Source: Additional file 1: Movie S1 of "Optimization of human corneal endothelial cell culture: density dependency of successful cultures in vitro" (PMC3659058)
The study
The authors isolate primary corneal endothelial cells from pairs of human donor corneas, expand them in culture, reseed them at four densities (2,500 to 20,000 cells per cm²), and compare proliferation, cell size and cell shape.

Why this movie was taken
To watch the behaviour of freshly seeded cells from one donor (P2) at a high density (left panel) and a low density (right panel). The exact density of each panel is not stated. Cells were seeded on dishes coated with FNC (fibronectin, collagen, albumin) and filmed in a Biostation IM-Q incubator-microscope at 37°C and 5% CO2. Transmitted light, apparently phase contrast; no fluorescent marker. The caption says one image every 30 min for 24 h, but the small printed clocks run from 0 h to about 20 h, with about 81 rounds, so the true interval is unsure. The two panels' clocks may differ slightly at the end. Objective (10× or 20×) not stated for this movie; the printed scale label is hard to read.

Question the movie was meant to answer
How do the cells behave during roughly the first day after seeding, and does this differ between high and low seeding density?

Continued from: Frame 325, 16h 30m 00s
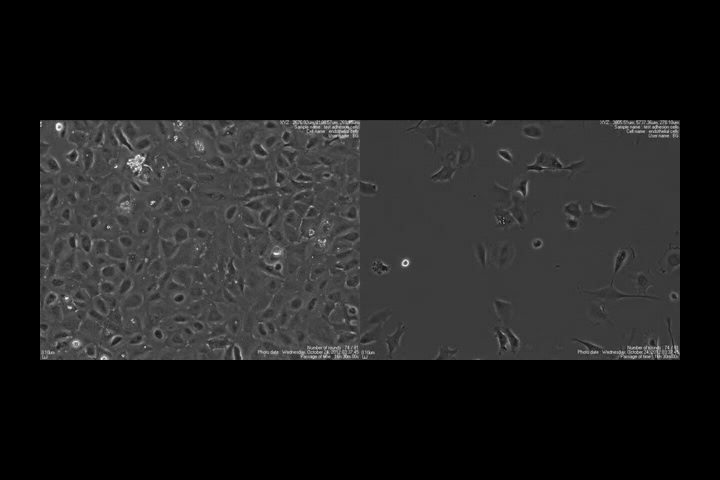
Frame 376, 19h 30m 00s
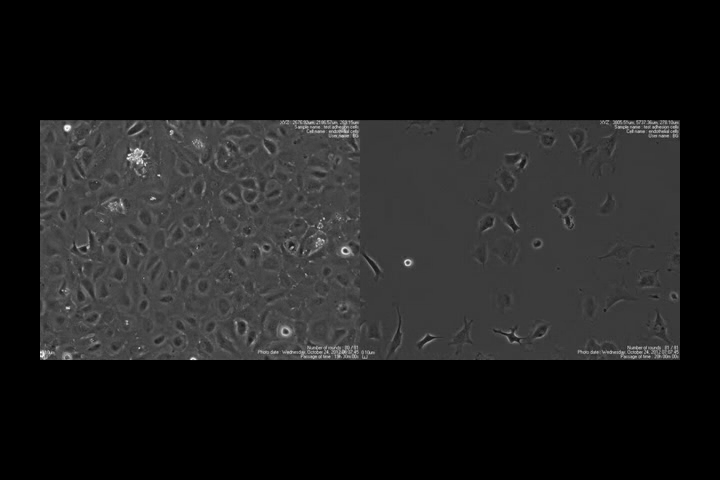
Toward the end of the first day, the dense culture is an almost continuous sheet of pale, oval to polygonal cells that still jostle and turn over, not yet a regular hexagonal mosaic. Near the granular patches, the raised cell brightened again, then broke into dark beads and grains over about 1.5 h, possibly by apoptosis. On the left, a cell contracted to a spiky body, became bright and two-lobed, then dark with two pointed arms; division or collapse are both possible. Two other cells have newly rounded up and could be mitotic or detaching.

The sparse cells, lacking confinement, still regroup without building a sheet. Both beaded cells flattened where they lay: the one near the unspread sphere became three-pointed within half an hour, and the one in the upper group a pale cell with a visible nucleus by 18 h. Their beading was thus probably reversible blebbing, as in cells that spread (PMC6391022) or recover from stress (PMC10329692), although a passing cell could have taken the first one's place. The upper group clustered, ringed a gap, then dispersed within about an hour, while two faint, flat cells below stayed anchored. One solitary sphere remains unspread. The sparse culture here is printed as 20 h, half an hour ahead of the dense one.

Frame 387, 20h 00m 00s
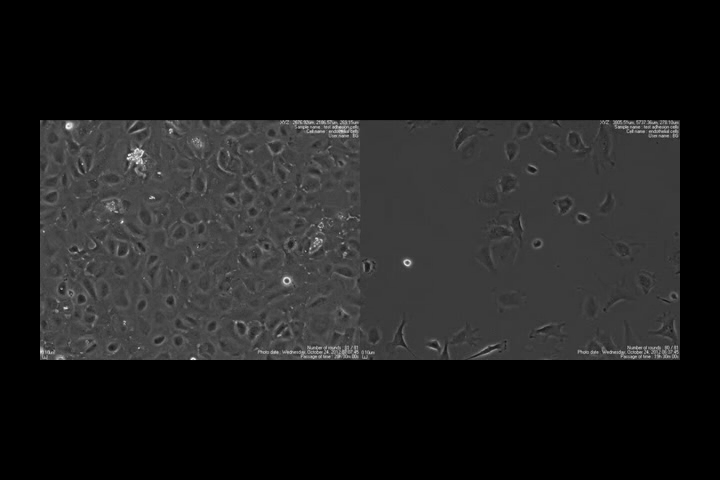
The dense sheet is closing over its losses while still turning over, as a wounded endothelium closes by spreading rather than mainly by division. Of the two newly rounded cells, the one beside the granular patch has given way to grains, suggesting death or detachment. At the other's site lie two narrow cells side by side, a good division candidate, though neighbours could have moved in. A bright sphere has appeared between the two sites, perhaps one of them dislodged. The two-armed cell on the left has shrunk to a small dark body among grains, which favours collapse over division, and little bare coat shows there, so neighbours have probably covered the gap.

The sparse culture's last two images are printed in reverse order, 20 h before 19 h 30 min. In clock order, the central cluster loosened, two compact cells came to lie against neighbours, one becoming beaded, and a right-hand cell lengthened its thin processes. With few neighbours, these cells remain mobile, without a sheet; one sphere never spread.

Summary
Corneal endothelial cells maintain a barrier by adhering to a matrix, spreading and meeting their neighbours. Here they rebuilt that arrangement from separated cells and clumps. At 0 h, many were rounded while others had begun to flatten. By 2.5 h, most cells in the dense culture had spread into wedges and spindles, most large clumps had dispersed, and the area under bright, raised cells had halved, from about 15% to 8%. Integrin adhesion and actin-driven crawling probably powered this. By about 3 h, little bare coat remained, but the cells kept exchanging places. By 12 h, most were broad, oval or polygonal, and the raised area was under 1%: some perched spheres probably spread late, while others detached or died. By 20 h, the cells formed an almost continuous sheet without a regular hexagonal mosaic.

The sparse cells also spread within hours, but repeatedly polarised, retracted, made brief contacts and separated through 20 h. Confinement, and perhaps junctions, probably quieted the dense cells: the correlation between successive half-hour images rose from about 0.3 at 4 h to nearly 0.6 by 16 h. The movie shows neither junctions nor restored barrier and pump function.

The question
The movie answers this partly. At both densities, cells attached, spread and moved, so many neighbours were not required. Density was associated with the outcome: dense cells went from clumps and scattered cells (0 h) to crowded spindles and wedges (2.5 and 4.5 h), then to a mostly polygonal sheet (12 and 20 h). Sparse cells remained separate or in temporary groups, with stars, spindles and discs still present at 12 and 20 h. The contrast is clear in these fields, but its cause is not: there is one donor and one field per unstated density, and the dense sample began more clumped. Images are half an hour apart throughout, and the sparse culture's last two are in reverse order. A few dense cells rounded up and were followed by two neighbours, near 4, 5, 9 and 20 h, which suggests occasional division, but neither a proliferation rate nor lasting cell identity can be judged.

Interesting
1. Long spindles in the dense culture became scarcer as the sheet flattened. Strongly elongated bodies fell only from about 30% at 3–6.5 h to 23–25% after 12 h, so the trend is modest. Elongation may be a reversible migratory state rather than a fixed fibroblast-like change. The direction is fairly certain, its meaning uncertain. Track labelled cells, stain ZO-1, N-cadherin and α-SMA, and vary confinement with micropatterns.

2. Cells differed greatly in when they spread. One sparse sphere never did, and one compact, crescent-shaped cell kept its shape and place from 1 to 20 h, while another sphere, unchanged for 14.5 h, flattened in place by 15.5 h. Rider spheres on flat cells also flattened late, two of them after a beaded phase, so roundness or blebbing alone does not prove death. I am fairly sure of these sequences; their cause could be viability, integrin recovery after dissociation or delayed access to the coat. Use viability dyes, integrin staining and nuclear tracking.

3. Bright granular patches, especially one in the upper dense sheet, persisted while neighbours moved. That one is present at 0 h, becomes compact and bright by about 3 h, and remains at 20 h. They could be adherent debris, dying cells or material being engulfed. Persistence is fairly certain, engulfment speculative. Combine annexin V, caspase and pH-sensitive debris labels with confocal imaging.

